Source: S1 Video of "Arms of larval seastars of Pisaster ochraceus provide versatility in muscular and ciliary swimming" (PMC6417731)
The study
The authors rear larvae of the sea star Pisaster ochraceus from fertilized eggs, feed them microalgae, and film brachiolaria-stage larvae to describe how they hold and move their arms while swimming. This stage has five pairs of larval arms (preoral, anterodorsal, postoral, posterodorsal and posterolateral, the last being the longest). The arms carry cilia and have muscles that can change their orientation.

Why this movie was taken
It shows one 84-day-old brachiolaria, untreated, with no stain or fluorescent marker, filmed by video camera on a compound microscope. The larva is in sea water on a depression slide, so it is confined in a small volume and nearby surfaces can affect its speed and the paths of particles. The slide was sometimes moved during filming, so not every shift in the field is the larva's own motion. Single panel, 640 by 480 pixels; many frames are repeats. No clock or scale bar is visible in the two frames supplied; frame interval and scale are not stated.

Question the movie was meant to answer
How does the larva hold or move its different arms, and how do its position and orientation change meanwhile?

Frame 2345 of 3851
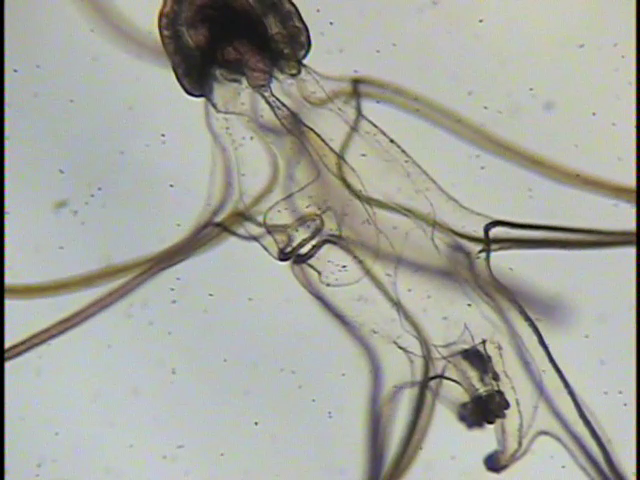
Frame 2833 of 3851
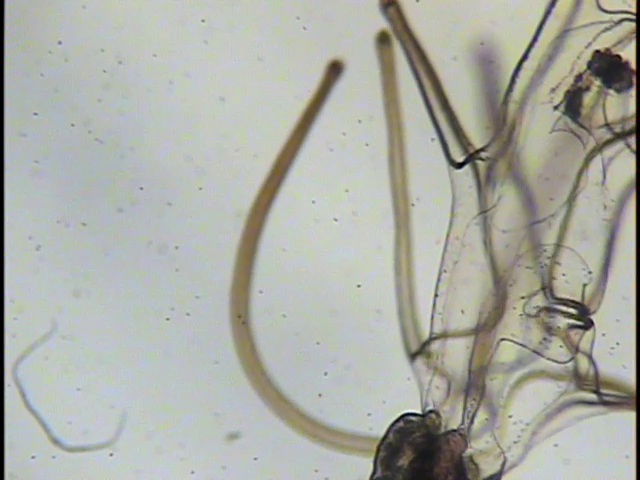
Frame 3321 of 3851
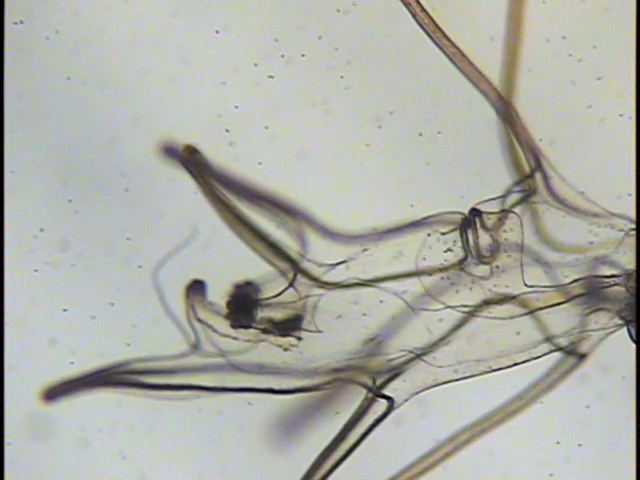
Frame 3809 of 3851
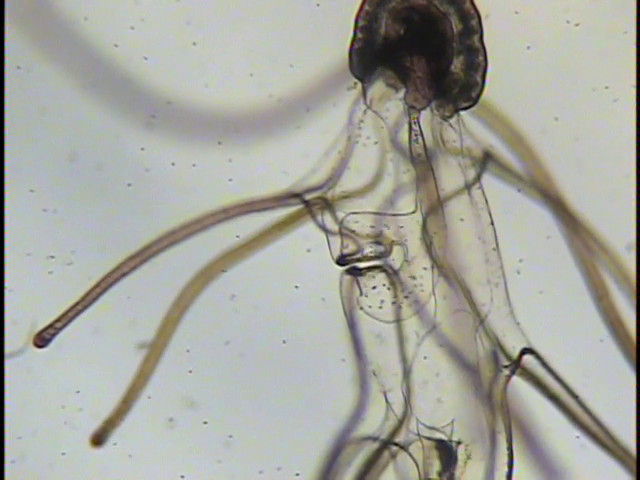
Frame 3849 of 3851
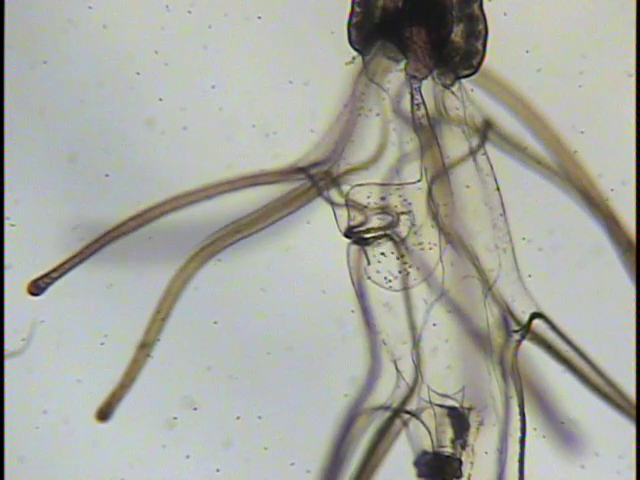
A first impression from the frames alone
Forward strokes of both rear arms coincide with repeated near-stalls in the larva's turn, and folding of the arms coincides with renewed turning. Seen: the notes record both rear arms swinging forward at about 3046-3150, 3350-3450 and 3606-3809, each with turning almost stopped. Turning then surges as the inner arm straightens forward and sweeps back (3189, 3299) and after the second stroke (3519). Established: ciliary thrust at this scale can be altered by drag and by arm orientation. Inference: the spread arms may act as muscular brakes or rudders on otherwise steady ciliary swimming. A coordinated state combining muscle contraction with ciliary arrest or reversal would look the same. The repetition makes pure chance less likely, but three episodes in one confined larva are few.

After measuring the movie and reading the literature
Opposed arm strokes may slow a larva's turn
In one confined sea star larva turning steadily toward its back, three late slowdowns, two of them near-stalls, came as its two longest arms swung forward on opposite sides of the body, but the cause is untested and other slowdowns came without this arm posture.

The cause of these slowdowns could not be tested: cilia are not resolved, there is one larva, and no other movie. What can be measured is how it turns and where its arms are.

The larva turns dorsally for nearly the whole movie. Registering trunk and rudiment, a method that recovered imposed rotations within 0.01 degree, gives an uneven turn. The rate falls to 10.5 degrees per 100 frames at 3130, rises to 45 at 3228, falls to 2 at 3389, rises to 36 at 3557, and stays at 3-6 from about 3770. So all three claimed slowdowns exist, but the first is only a halving, and the third starts some 150 frames after its stated window.

Around all three, the near posterolateral arm swings forward dorsally and the blurred far one ventrally. The crisp pair seen after 3400 is the postoral pair, which also points forward in the last two. Turning is slower in four windows of far-arm ventral swing (15 against 29.5, p=0.002, windows chosen after the rates were seen). Two further ventral excursions bring no slowing; with them the difference shrinks but holds (p=0.015). Five of nine slowdowns have no such swing. Timing is too coarse to say which comes first.

Several readings failed. Folding does not reliably precede faster turning. Backward sweeps of the near arm raised the rate in two of three cases and lowered it in one. Postoral angle follows the slow decline in turning but not the late stalls.

The source paper offers the simplest basis: dorsal posterolateral strokes turn the larva dorsally, ventral strokes ventrally, and backward-pointing postoral arms go with dorsal turning. I infer that opposed strokes partly cancel, at about even odds. A pure drag brake is weakened, not excluded, by spread arms at 1401 and 2437 without a stall. Moving particles in the last stall argue only against a general ciliary arrest. Chance overlap or slide contact remains a serious rival.

All six figures were viewed. Only Fig 5 shows this larva, in two frames described as having fixed arms; the slowdowns and later strokes are not reported. What remains new is a turn-rate trace and a tentative association in one larva. Many larvae in deep water, with both posterolateral arms in view and cilia resolved, would be needed to decide.

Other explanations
1. Coincidence of independent rhythms, or contact with the slide (about 25%). For: one confined larva, few and autocorrelated events, windows chosen post hoc, 5 of 9 slowdowns without the posture. Against: the association survives adding both exceptions (p=0.015).
2. Passive drag brake or rudder from spread arms (about 15%). For: arms are widely spread in stalls 2 and 3. Against: arms also look spread at 1401 (rate 42) and 2437 (rate 25) without a stall, though the posture is less forward, so drag is not excluded.
3. Ciliary arrest or reversal coordinated with muscle (about 10%). Cilia are not resolved. Particles moved 5.7-5.8 px per 7-frame step in stall 3, against 3.2 at 3650 and 5.5 at 2500, which argues against global arrest only; arm-driven or residual flow could give the same, and local reversal remains possible.
4. Slide movement: translation cannot change trunk angle; unlikely. It did spoil the flow check in stall 2.
5. Splice or codec artefact: corrupted frames 624-631 and 2234-2241 lie outside the finding.

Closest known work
PMC6417731 (source, opened) is the nearest. Same: species, this larva, and control of turning by arm direction and strokes. Left as new: a turn-rate trace of this movie with its slowdowns, and the association with a ventral far-arm swing opposite a dorsal near arm.
It cites Gemmill (Asterias), Lacalli (rotation of the hanging larva) and Strathmann (forward arms reverse swimming); I know these only through its text and did not open them.
PMC8427176 (Asterias bipinnaria, opened at selected passages): development and nervous system; no arm-stroke steering in the passages seen.
PMC5531833 (Platynereis ciliary arrests) and PMC8578555 (starfish-inspired ciliary bands): search results only, not opened.
Six searches of openly licensed titles and abstracts found no report of arm braking in sea star larvae; older literature was not covered.

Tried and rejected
- OpenCV and SIFT were unavailable; rigid registration was used and passed a known-rotation control.
- Registration failed near frame 302 (correlation 0.22), so rates at about 250-330 are unreliable; frames 498-645 were not tracked.
- Postoral mean angle as the cause of the late stalls: not supported.
- Near-arm backward sweep as the cause of surges, which I held in my first draft: dropped, since the rate falls in 1 of 3.
- Folding as the trigger of renewed turning: dropped.
- Flow check in stall 2: unusable because the slide moved.
- Lag between arm and turn: not resolved.
- Frame rate is not stated, so rates are per file frame.

